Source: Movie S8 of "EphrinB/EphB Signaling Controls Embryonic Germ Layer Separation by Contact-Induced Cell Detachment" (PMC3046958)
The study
The authors place explants of mesoderm on dissected blastocoel roof (BCR, ectoderm), film the reconstituted boundary live, and test what ephrinB/EphB signalling and the GTPases RhoA and Rac do there.

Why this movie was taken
It is one of a set that alters Eph signalling and GTPase activity together. The BCR expresses ΔCEph, an EphB4 receptor lacking its cytoplasmic part, intended to block forward Eph signalling, plus constitutively active Rac (V12Rac), at a low level. The mesoderm is not stated to carry either construct. Mesoderm cell membranes are red (mCherry); BCR cell membranes are green (membrane GFP). Live confocal microscopy, single panel, opening with a text card. The authors added arrows, arrowheads and spots as pointers, and playback pauses for two time frames where the spots appear. Frame interval and scale are not stated for this movie.

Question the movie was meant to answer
How do mesoderm and BCR cells behave towards each other at their shared boundary over time when the BCR expresses both ΔCEph and V12Rac?

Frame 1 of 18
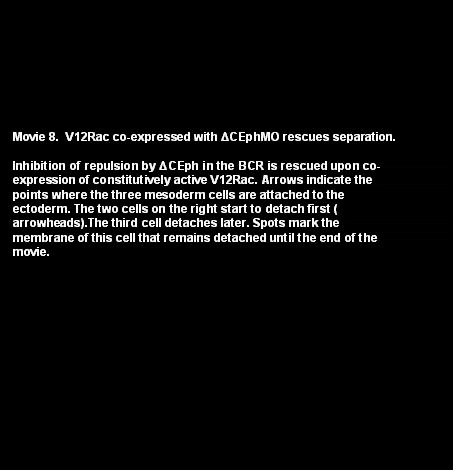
In the Xenopus gastrula, involuting mesoderm moves along the inner face of the blastocoel roof without mixing into it, and the two tissues stay apart at Brachet's cleft. Other work on this boundary suggests that they are not simply non-adhesive: cells touch, adhere through cadherins, then pull apart and re-attach in cycles. EphrinB ligands on one tissue engage EphB receptors on the other, and the receptors' cytoplasmic domains signal through Rho-family GTPases to the actin cortex, breaking the contact.

Here the roof cells carry an EphB4 that can probably still bind ephrinB but cannot signal inward, so their forward signalling should fail and contacts with mesoderm should persist. The same cells carry a low dose of GTP-locked V12Rac, which needs no receptor input. If Rac acts downstream of EphB, it should restore detachment. Unaltered mesoderm may still signal through its own receptors, so any rescue concerns the roof's contribution.

No cells are visible yet; the opening card gives the authors' reading, that three attached mesoderm cells detach, two first and the third later and lastingly. Its title says "ΔCEphMO" but its text says ΔCEph, matching the described construct. Whether the membranes really part remains to be seen.

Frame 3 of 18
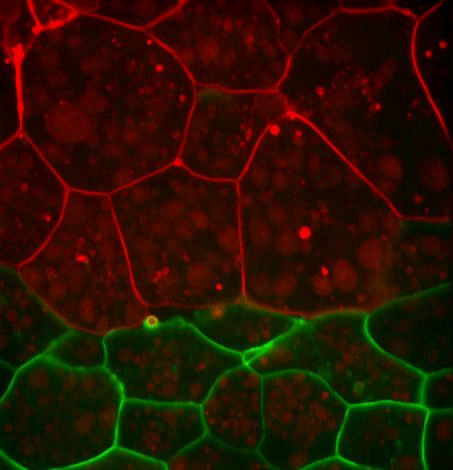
The two tissues start in close contact but unmixed. Three front-row mesoderm cells press against the roof, with mCherry and GFP membranes running together under the left and right cells. The middle cell meets the roof less evenly, and a narrow dark space under part of it suggests a local gap, although a single optical section cannot show whether the cells touch above or below. The contact is therefore extensive but perhaps not complete, and this first view cannot reveal repulsion or its absence.

Within each tissue, cells are joined along nearly continuous borders, as expected if cadherin adhesion there is intact; low-level V12Rac has not visibly broken up the roof. Membranes look fainter at the interface, partly because each label comes from one membrane there rather than two. A small body at the boundary carries both labels, possibly membrane torn off or taken up during an earlier contact, or simply debris.

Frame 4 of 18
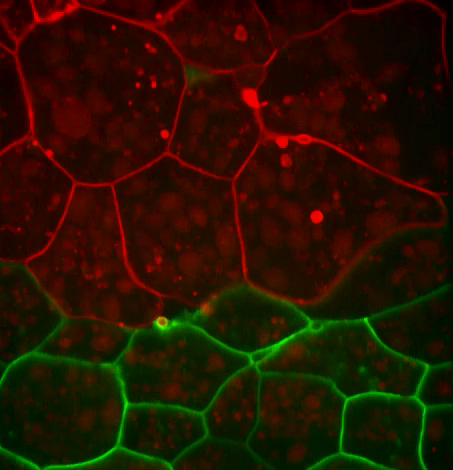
The two tissues stay attached, but their cells reshape the shared border. On the right, a weakly GFP-outlined cell, probably roof, now extends as a wedge under the front mesoderm cell, which tapers to a point over it. The mCherry and GFP edges still follow each other along this new face, so cells have slid or spread over one another without separating. An oblique interface shifting through the optical section could exaggerate the change.

Below the middle mesoderm cell, a roof cell bulges forward and meets more of its front. The dark space narrows to a pocket beside the doubly labelled body, so the earlier gap has partly closed rather than begun a detachment.

Such bulging needs active cortical actomyosin and could reflect V12Rac-driven spreading, but ordinary motility would do the same. The rescue of separation is not yet visible. Mesoderm cells also shift their junctions, where mCherry-rich membrane gathers, while remaining joined.

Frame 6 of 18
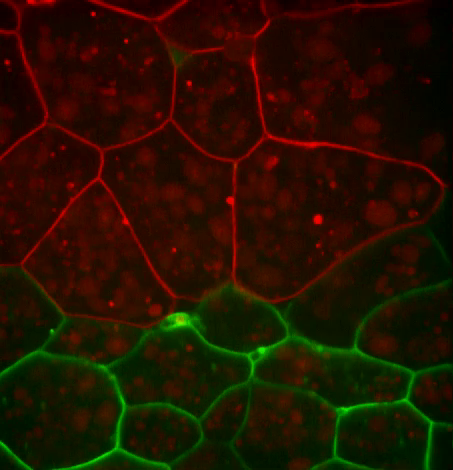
The mesoderm is rearranging from within while its front stays attached to the roof. The left front cell loses its short border with the large cell behind it: that junction shrinks to almost nothing, and a new one then grows across it, joining the middle front cell to the left cell's other neighbour. This is a neighbour exchange, typical of a cohesive but fluid tissue, probably driven by cortical tension and cadherin turnover, although tilted cells shifting through the optical section could contribute.

The left cell becomes triangular but keeps its broad base on the roof, so remodelling has not pulled it off. The pocket beside the middle cell is now largely occupied by GFP-rich membrane around the doubly labelled body, perhaps a ruffle or membrane being taken up. On the right, mesoderm and roof edges still run together and the mesoderm tip broadens. No front cell has detached, so V12Rac's expected rescue is still not apparent.

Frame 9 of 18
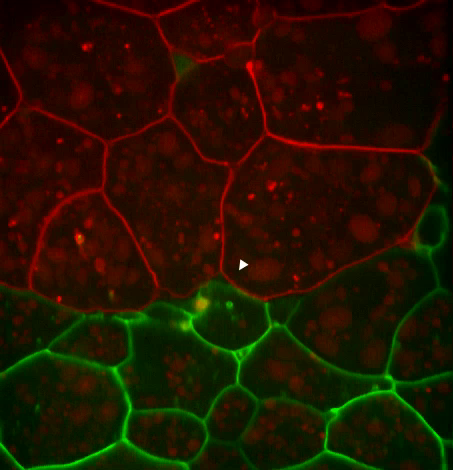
The boundary is loosening first at the left and middle mesoderm cells. The left cell's rear swells from a triangle into a dome, consistent with rising cortical tension. Its mCherry front wrinkles at frame 8, as mesoderm edges do where they retract in the study's wild-type movie, but by frame 9 it is smoother and short GFP-rich strips of roof membrane lie close beneath it, so a gap there is not resolved. The middle cell's front becomes scalloped above GFP-rich roof folds, with narrow spaces between. The right cell still follows the roof, and its labels merge near its inner corner; beside its outer end a small roof lobe appears, adding contact. The authors' arrowheads fall in the left and middle cells at frame 8 and in the right cell at frame 9, which does not fit the card's statement that the two right-hand cells go first.

Doubly labelled bodies lie at the roof edge and, newly, inside the left mesoderm cell, suggesting membrane transfer as contacts loosen. In other work, EphB and ephrinB cells bite membrane from each other with help from a Rac activator, and ephrinB cells can take in EphB lacking its cytoplasmic part (PMC6781437). Tearing of adherent membrane remains possible. Both tissues stay cohesive.

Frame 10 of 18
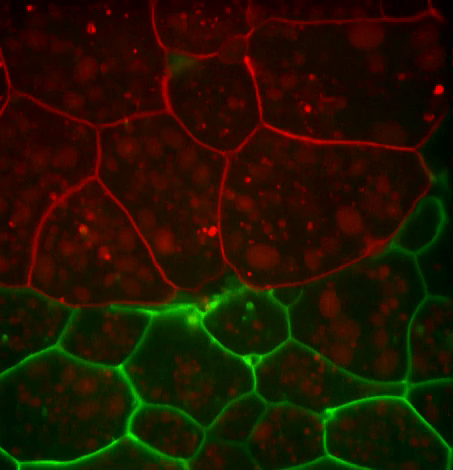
The middle mesoderm cell and the roof are now pulling apart. A cleft, dark in places and hazy with GFP in others, runs under most of the middle cell's faint mCherry front and reaches the corner of the right-hand cell. The roof cell that had bulged against that corner has flattened, leaving only diffuse GFP there, so the roof is withdrawing as well as the mesoderm. Its exposed edge is thick, bright and ragged, probably folded or ruffled membrane left as contact was lost. V12Rac could drive such ruffling, though a tilted membrane would look similar.

The large doubly labelled body has shrunk or left the section, with smaller bodies remaining, consistent with membrane being broken up or taken up during release.

The left cell is not coming away: its base has widened along the roof, and only its inner corner overhangs the cleft. The right cell remains attached along most of its front, but the roof's retreat begins to free its inner corner, beside the place where the authors set an arrowhead one frame earlier. Both tissues stay cohesive, so the separation is local to the boundary.

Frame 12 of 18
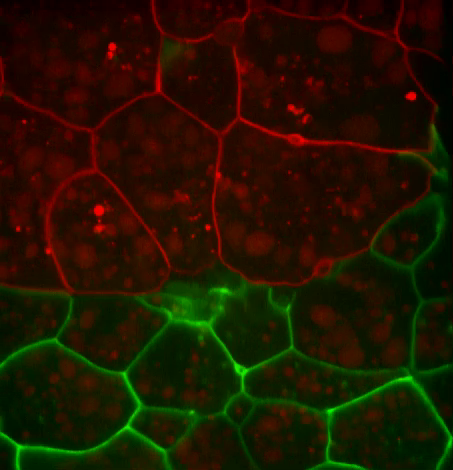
The cleft under the middle mesoderm cell has opened further, and most of the movement is on the roof side. The mesoderm front stays faint and smooth, while the roof cell's edge sinks away from it and straightens across its top. Its neighbour on the right loses its sharp front outline. Diffuse GFP in the cleft is probably roof membrane, either ruffles or a tilted surface, so this section may understate remaining contact. Most of the doubly labelled bodies have left the section, consistent with membrane release finishing.

The left mesoderm cell rounds up and its base shortens by about a third. Its inner corner lifts, but the rest still lies flat on the roof, so its detachment is partial.

The right cell loosens at its inner shoulder, where mCherry and GFP no longer merge and its edge turns wavy. Elsewhere it stays close to the roof. The authors' spots at frame 11 run along its outer flank, marking it as their third cell, but no gap is resolved between mCherry and GFP edges there. An mCherry-bounded loop has formed on its base, and at its outer end a GFP-rich strand enters the junction between two mesoderm cells, perhaps a Rac-driven protrusion. Separation is therefore uneven from cell to cell, as expected if V12Rac restores detachment, though control roofs are needed to show that.

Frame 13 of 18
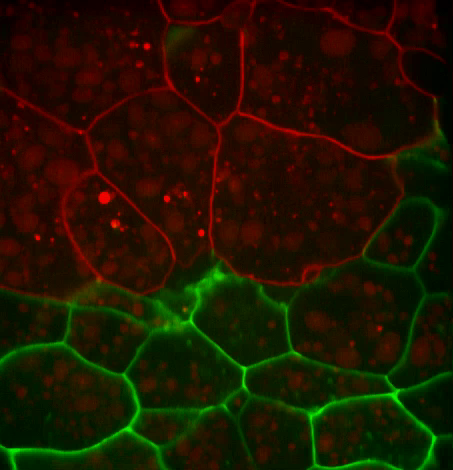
The left mesoderm cell loses part of its footing on the roof but does not come off it. Its base narrows further, to about half its width three frames earlier, and becomes a rounded front. Its outer corner shifts inward, leaving its outer mesoderm neighbour facing that stretch of roof. A roof cell or lobe with yolk-like granules rises beneath it as a GFP-edged wedge, and mCherry and GFP edges run together along the new face, so contact is exchanged rather than lost. Only the cell's inner side is free, bordering the cleft. V12Rac could favour such spreading by the roof, but a cell tilting into the section would look similar.

The middle mesoderm cell retracts further, its faint mCherry front drawn up between its neighbours above a deeper dark cleft. This time the mesoderm clearly moves too, so separation is not only roof withdrawal. The roof is not simply retreating either: one cell extends a ragged, GFP-rich process to the right mesoderm cell's inner corner, making contact beside the cleft.

The right cell stays broadly attached. The mCherry-bounded loop on its base persists as a small local fold, while its outer end draws back and roof membrane remains beside it.

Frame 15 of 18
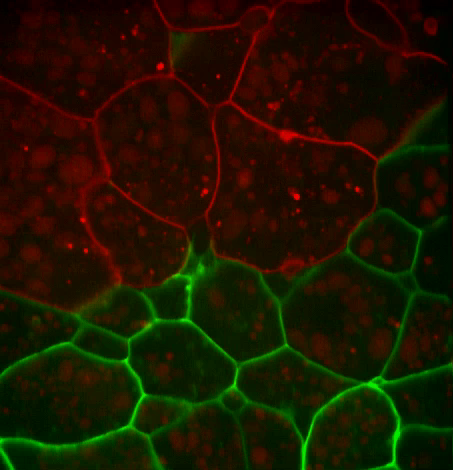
The middle mesoderm cell completes its withdrawal in this section. Its faint front first rounds into a bleb-like lobe, then shrinks to a narrow edge held between its neighbours above a small dark cavity, so in this plane those neighbours nearly close over it. Cortical contraction probably drives this, though the cell may also slip out of plane.

The left cell does the opposite and gains roof contact. Roof membrane follows its base and now its inner side too, where mCherry and GFP merge. The ragged GFP-rich mass there resolves into a small, sharply bordered roof cell or lobe, with thin extensions lining both sides of the cavity. The inner side that was free is therefore covered again, consistent with detachment followed by renewed contact. V12Rac could favour this spreading.

The right cell narrows at its outer end but remains attached as a roof cell fills in beside it, and the two labels overlap more along the flank. The mCherry-bounded loop on its base collapses into a clump, suggesting that surplus membrane is being folded up. Its lasting release is not visible.

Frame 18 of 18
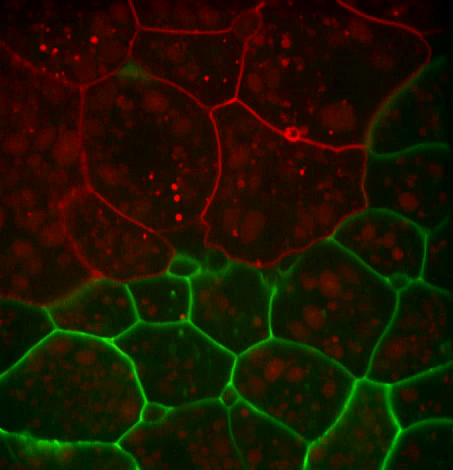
Roof contact beside the middle mesoderm cell flickers from one neighbour to the other before it is lost. The GFP-rich extension first lets go of most of the left mesoderm cell's inner side while climbing the right cell's (frame 16). It then leaves the right cell and spreads up the left one (frame 17), before collapsing into small rounded loops (frame 18). The right cell's freed mCherry edge is left crinkled, like retracting mesoderm edges in the study's wild-type movie. Repeated extension and retraction of roof actin could drive this, although folds tilting through the section could also contribute.

The middle cell's faint front widens again above a hazy space, still apart from the roof, so its narrowing was temporary but its separation is the most lasting here.

At frame 17 two mCherry-bright bodies with some GFP appear in the roof, one inside a cell in the second row. They could be mesoderm membrane taken in by the roof, but they last one frame, and a bright granule crossing the section would look similar.

The left cell's base stays on the roof. The right cell's membrane clump disappears and a small pocket remains where two roof cells meet beneath it, but most of its front, including the flank the authors spotted, still follows the roof. Both tissues stay cohesive and unmixed. This section supports local, repeated detachment with V12Rac, but not clear release of all three cells; attributing it to Rac needs the ΔCEph-only comparison.

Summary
Mesoderm glides along the blastocoel roof by attaching and detaching. In other work, ephrin–Eph signalling, running forward into both tissues, drives these cycles through transient Rho-GTPase activity (PMC4172438). Here the roof's forward signalling should be blocked, while V12Rac supplies Rac activity independently of the receptor.

The tissues begin closely apposed, with a small gap under the middle of three mesoderm cells (frame 3). This narrows as roof cells bulge and wedge against the mesoderm (frame 4), and mesoderm cells exchange neighbours without leaving the roof (frame 6). Contacts loosen around frames 8–9; by frames 10–12 a cleft opens under the middle cell, mainly through roof withdrawal. The left cell's base shrinks to about half its width between frames 10 and 13, but a roof cell stays against it, and its free inner side is covered again by frame 15. A roof extension then touches the right and left cells in turn (frames 16–17) and collapses. At frame 18 the middle cell remains apart, the right cell's inner edge is free and crinkled, and most of the left and right fronts still follow the roof. Both tissues stay cohesive and unmixed throughout. No time interval is given, so rates are unknown.

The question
Partly answered. With both constructs in the roof, boundary cells still detach locally and re-attach. The middle cell's separation is clearest (frames 10–18); the left cell is freed only at its inner side, and the right cell's release is partial. I do not see lasting release of all three cells. The card says the two right-hand cells detach first, yet the arrowheads mark the left and middle cells at frame 8 and the right cell at frame 9, and the spots at frame 11 lie along the right cell's outer flank. The pointers thus make the right cell the third, against the card's wording. No gap is resolved along that flank, and its labels overlap more by frame 18 than at frame 11, so its stated lasting detachment is not evident in this section. In the study's movies, retracting wild-type mesoderm has similarly wrinkled edges, whereas ephrinB2-depleted mesoderm keeps its labels merged with the roof's. The behaviour here is therefore compatible with Rac rescue, but showing rescue requires matched ΔCEph-only roofs, repeats and optical stacks.

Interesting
1. Doubly labelled bodies gather at the boundary (frames 3–10), some lie inside the left mesoderm cell (from about frame 8), and mCherry-bright bodies with some GFP appear in the roof at frame 17 only. They could be Eph–ephrin membrane bitten off and internalised, as seen in both directions between EphB and ephrinB cells (PMC6781437), or torn membrane, or bright granules. Confidence is moderate that both labels coincide at the boundary and in the mesoderm, low for the roof bodies and for mechanism. Tagged ephrinB and EphB, z-stacks and endocytosis inhibitors would help.

2. Small GFP-bounded profiles lie at roof vertices, singly at frames 4 and 10 and at several vertices at frames 16–18. They could be V12Rac-induced protrusions, fluid-filled gaps or tips of deeper cells. Confidence is moderate that they are real, low on cause. Compare V12Rac doses in z-stacks with an extracellular dye.

3. A faint GFP patch stays at a mesoderm junction well behind the boundary (frames 3–18), moving with its neighbours. It could be a stray roof cell, a shed fragment or out-of-focus signal. Confidence is high that it persists, low on identity. Photoconvertible roof membrane and deep stacks could trace its origin.

